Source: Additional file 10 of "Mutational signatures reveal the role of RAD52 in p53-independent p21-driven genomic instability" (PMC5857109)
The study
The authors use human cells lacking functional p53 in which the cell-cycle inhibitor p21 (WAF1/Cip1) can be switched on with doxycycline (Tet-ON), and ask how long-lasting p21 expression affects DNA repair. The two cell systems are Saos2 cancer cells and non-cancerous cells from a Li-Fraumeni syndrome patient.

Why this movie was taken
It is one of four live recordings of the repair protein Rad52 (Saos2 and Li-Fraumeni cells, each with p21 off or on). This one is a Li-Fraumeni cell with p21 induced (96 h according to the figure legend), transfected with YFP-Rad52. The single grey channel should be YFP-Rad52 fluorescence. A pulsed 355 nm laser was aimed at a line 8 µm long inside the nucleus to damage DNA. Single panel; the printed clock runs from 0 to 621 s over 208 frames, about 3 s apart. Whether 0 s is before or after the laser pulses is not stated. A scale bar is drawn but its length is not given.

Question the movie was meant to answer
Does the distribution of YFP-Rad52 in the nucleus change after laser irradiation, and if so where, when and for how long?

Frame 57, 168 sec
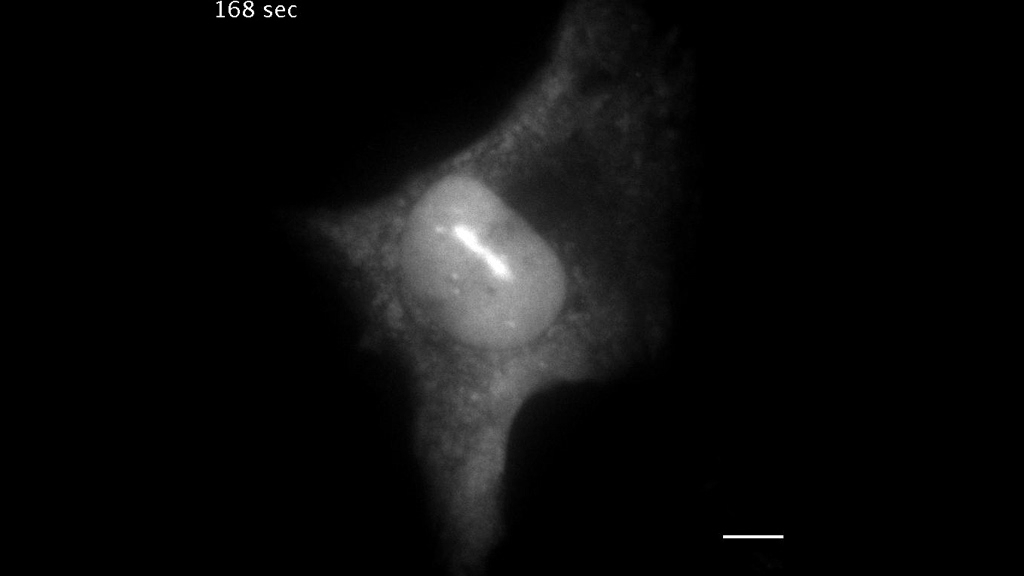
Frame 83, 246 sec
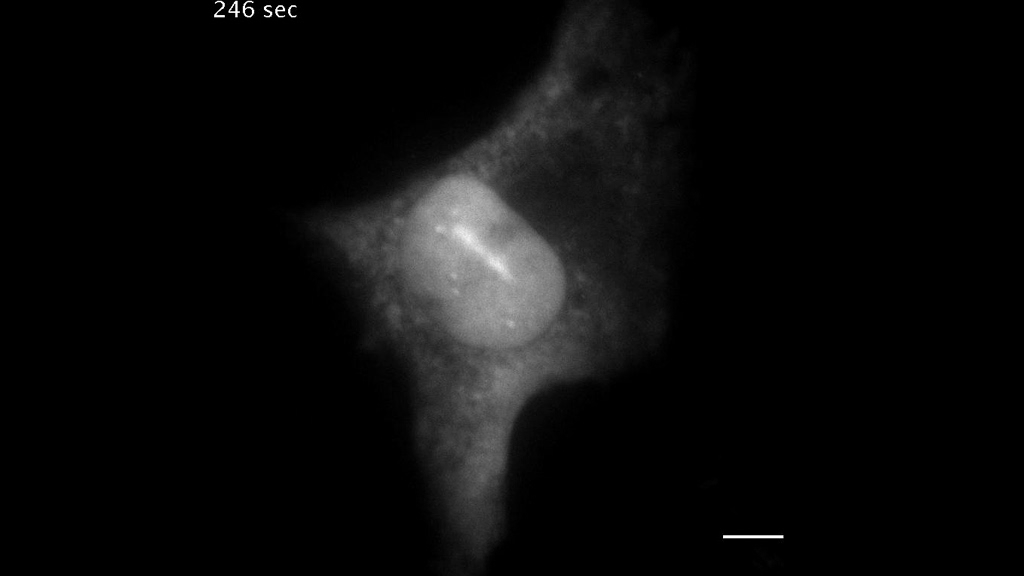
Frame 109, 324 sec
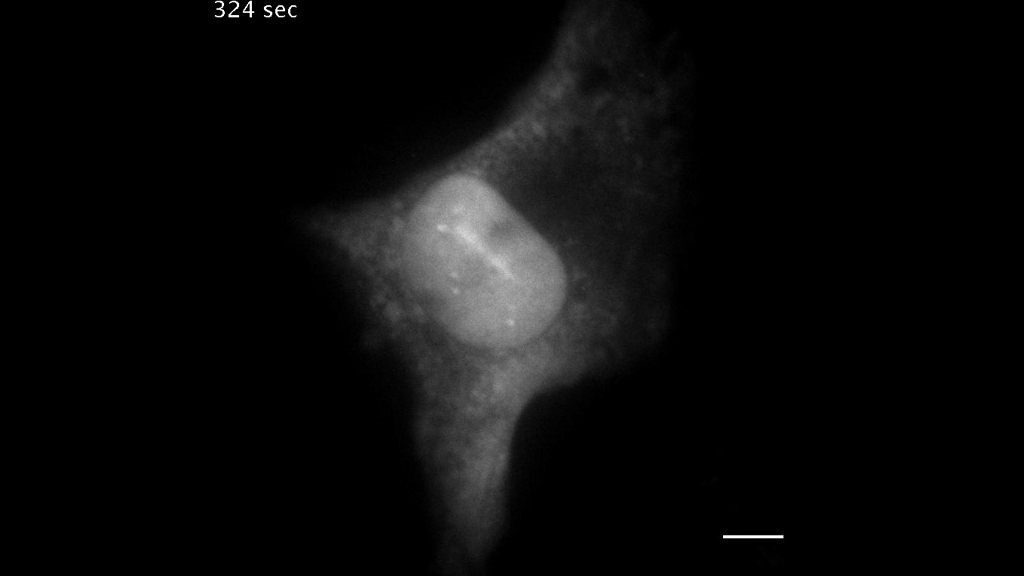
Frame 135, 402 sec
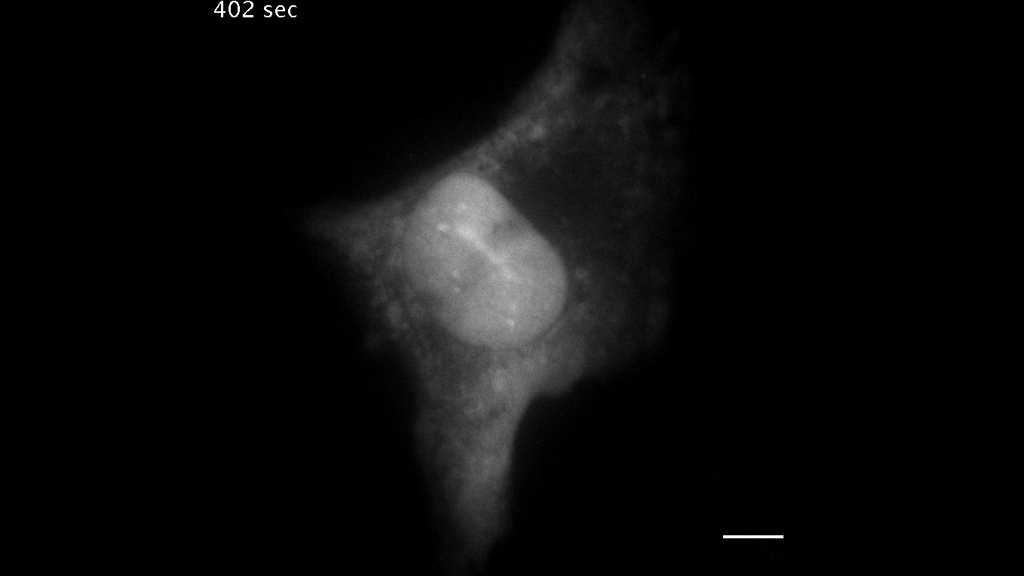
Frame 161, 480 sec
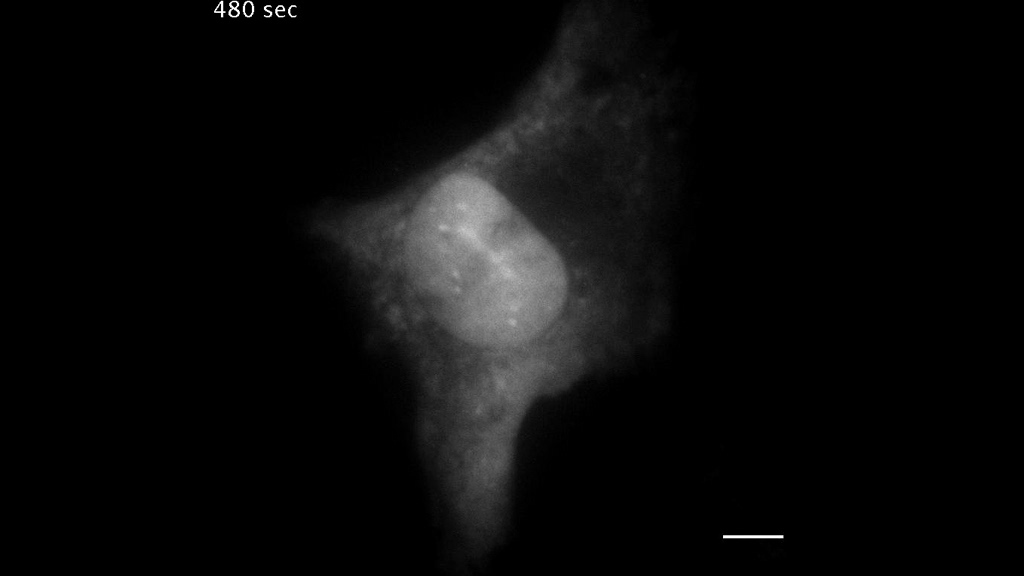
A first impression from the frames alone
Rad52 retention has two phases: a large wave released within minutes and a small residue that stops declining. Seen: the track holds until about 120 s, loses most of its signal between about 2 and 5 min, then keeps about 22-25% contrast from about 400 to 621 s. The free pool hardly dims during the main release, so general bleaching does not explain it. Inference: two kinds of binding site may coexist, an acute short-lived one (for example PAR-dependent) and a smaller set of lasting lesions. One process reaching a new exchange equilibrium would look similar. Release does not show repair.

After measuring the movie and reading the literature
Most Rad52 leaves laser damage; a remainder stays
After a laser cut across one cell's nucleus, the repair protein Rad52 piles up on the damaged line, mostly leaves between about 2 and 5 minutes, and a fainter line then persists to the end of the 10-minute movie.

Rad52 helps repair broken DNA. In this Li-Fraumeni cell with p21 induced, a laser line first bleaches, then fills with YFP-Rad52 within seconds. The question was whether the protein then leaves in two phases. What binds it, and whether bound protein exchanges, cannot be tested with these movies.

In this one cell the kinetics are real. Line brightness over its flanks is 0.61 at 120 s, 0.28 at 300 s, 0.21 at 420 s and 0.25 at 621 s, while distant nucleoplasm changes only from 141 to 139 during the main release. The line's centre is clipped to white through most of 36-162 s, so the peak is a lower limit. Its unclipped shoulder holds to about 120 s and then falls from 0.22 to 0.05. The site was slightly brighter before irradiation; correcting for this puts the residue at 17-20%, below the reader's 22-25%. It still exceeds all random lines tested in the same nucleus, and the ratio is flat for the last 220 s at any modest black level. The residue is uneven along the line.

Repetition is limited. Loss of most contrast appears in 2 of 4 Rad52 cells, both p21-on: here and in Saos2, 1.40 to 0.38. Li-Fraumeni p21-off loses only about a third, 0.37 to 0.27, and Saos2 p21-off is saturated early. A residue above the 97.5th percentile of random lines is present in 3 of 4 cells; the Saos2 p21-off one is mostly within nuclear texture. One cell per condition cannot show a p21 effect. A single Polκ line instead gains contrast despite heavier bleaching.

The mechanism is open. A single exponential to zero fails, but a delayed switch-off to a constant beats two exponential pools in one window and loses in another. Two kinds of site, or one kind settling to a new equilibrium, both fit.

The paper already plots the fall-to-plateau for Saos2 and, weakly, for p21-off Li-Fraumeni cells; its text says only 'fast recruitment and maintenance'. For this movie's condition the mean curve stays at 1.75-1.85, whereas the paper's formula applied here gives 1.56 falling to 1.21. One display-scaled, partly clipped cell against a five-cell mean does not show the plot to be wrong.

A database of laser kinetics already describes removable and non-removable fractions and detachment delays. The observation is sound, the two-site reading plausible but untested, and the novelty low.

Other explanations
1. One kind of site whose number or affinity falls to a new exchange equilibrium (about 35%). For: delayed, sigmoidal fall and flat late ratio. Against: nothing in this movie; FRAP would decide.
2. Slow first-order loss still in progress, plateau only apparent (about 10%). Against: ratio flat or slightly rising for 220 s. For: absolute amplitude falls 2% per 100 s; the recording is short.
3. Residue is nuclear texture or chromatin rearrangement (about 10% as sole cause here). For: site already brighter, residue patchy, neighbouring region darkened; in Saos2 p21-off the residue is within texture. Against: here it is outside the random-line range, narrow and aligned with the track.
4. Bleaching, focus loss or clipping causes the fall (under 5%). Against: nucleoplasm flat, edges not blurred, unclipped shoulder shows the fall. Clipping does hide the peak.
5. Black-level subtraction causes the flat or rising ratio (contributes; main cause under 10% here). For: in Li-Fraumeni p21-off the ratio climbs to 0.9 as the nucleus fades to near black. Against: adding an offset leaves the plateau.

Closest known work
Nearest: PMC8470695, DNArepairK (opened): UV-laser kinetics of 70 repair proteins; describes a detachment delay, biphasic kinetics, and 'removable' and 'non-removable' fractions for proteins not fully dissociated by the end. Same kind of behaviour; its near-physiological RAD52 has a recruitment halftime over 10 min, so the early wave here is much faster.
PMC5857109 (source; opened): Fig. 5c plots Rad52 falling to a plateau in Saos2 and slightly in p21-off Li-Fraumeni cells; no fall for this condition.
PMC3408406 (opened passages): live Rad52, Mdc1 and 53BP1 after ion microirradiation; Rad52 foci at about 10 min or later, depending on damage density; Rad52 kinetics could not be fitted. Differs in damage type and time scale.
PMC6175878 (opened passages): CSB- and R-loop-dependent RAD52 recruitment; candidate mechanism, no matching kinetics found.
PMC4756852 and PMC4028083 (abstracts only): laser conditions change repair-factor responses.
Left as new: only that one Li-Fraumeni p21-on cell releases most of its Rad52, unlike its condition's plotted mean.

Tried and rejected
Bleaching, focus, drift, clipping and black level as full explanations. Gaussian fits excluding clipped pixels still underestimate the peak, so no exact retained fraction is claimed. Fits did not settle on two first-order pools. My first count of 3 of 3 repeats was withdrawn after random-line controls in each movie: the Saos2 p21-off residue fails. Those controls can overlap the track or bright foci, so they are conservative; in Li-Fraumeni p21-off the residue passes the 97.5th percentile but not the maximum at 300, 390 and 675 s. File 7 gives no early kinetics (clipped). Late rises in files 8 and 9 were not taken as biology: the pool fades towards black and, in file 8, the nucleus deforms. Searches for RAD52 with PARP, FRAP or laser found no closer match.

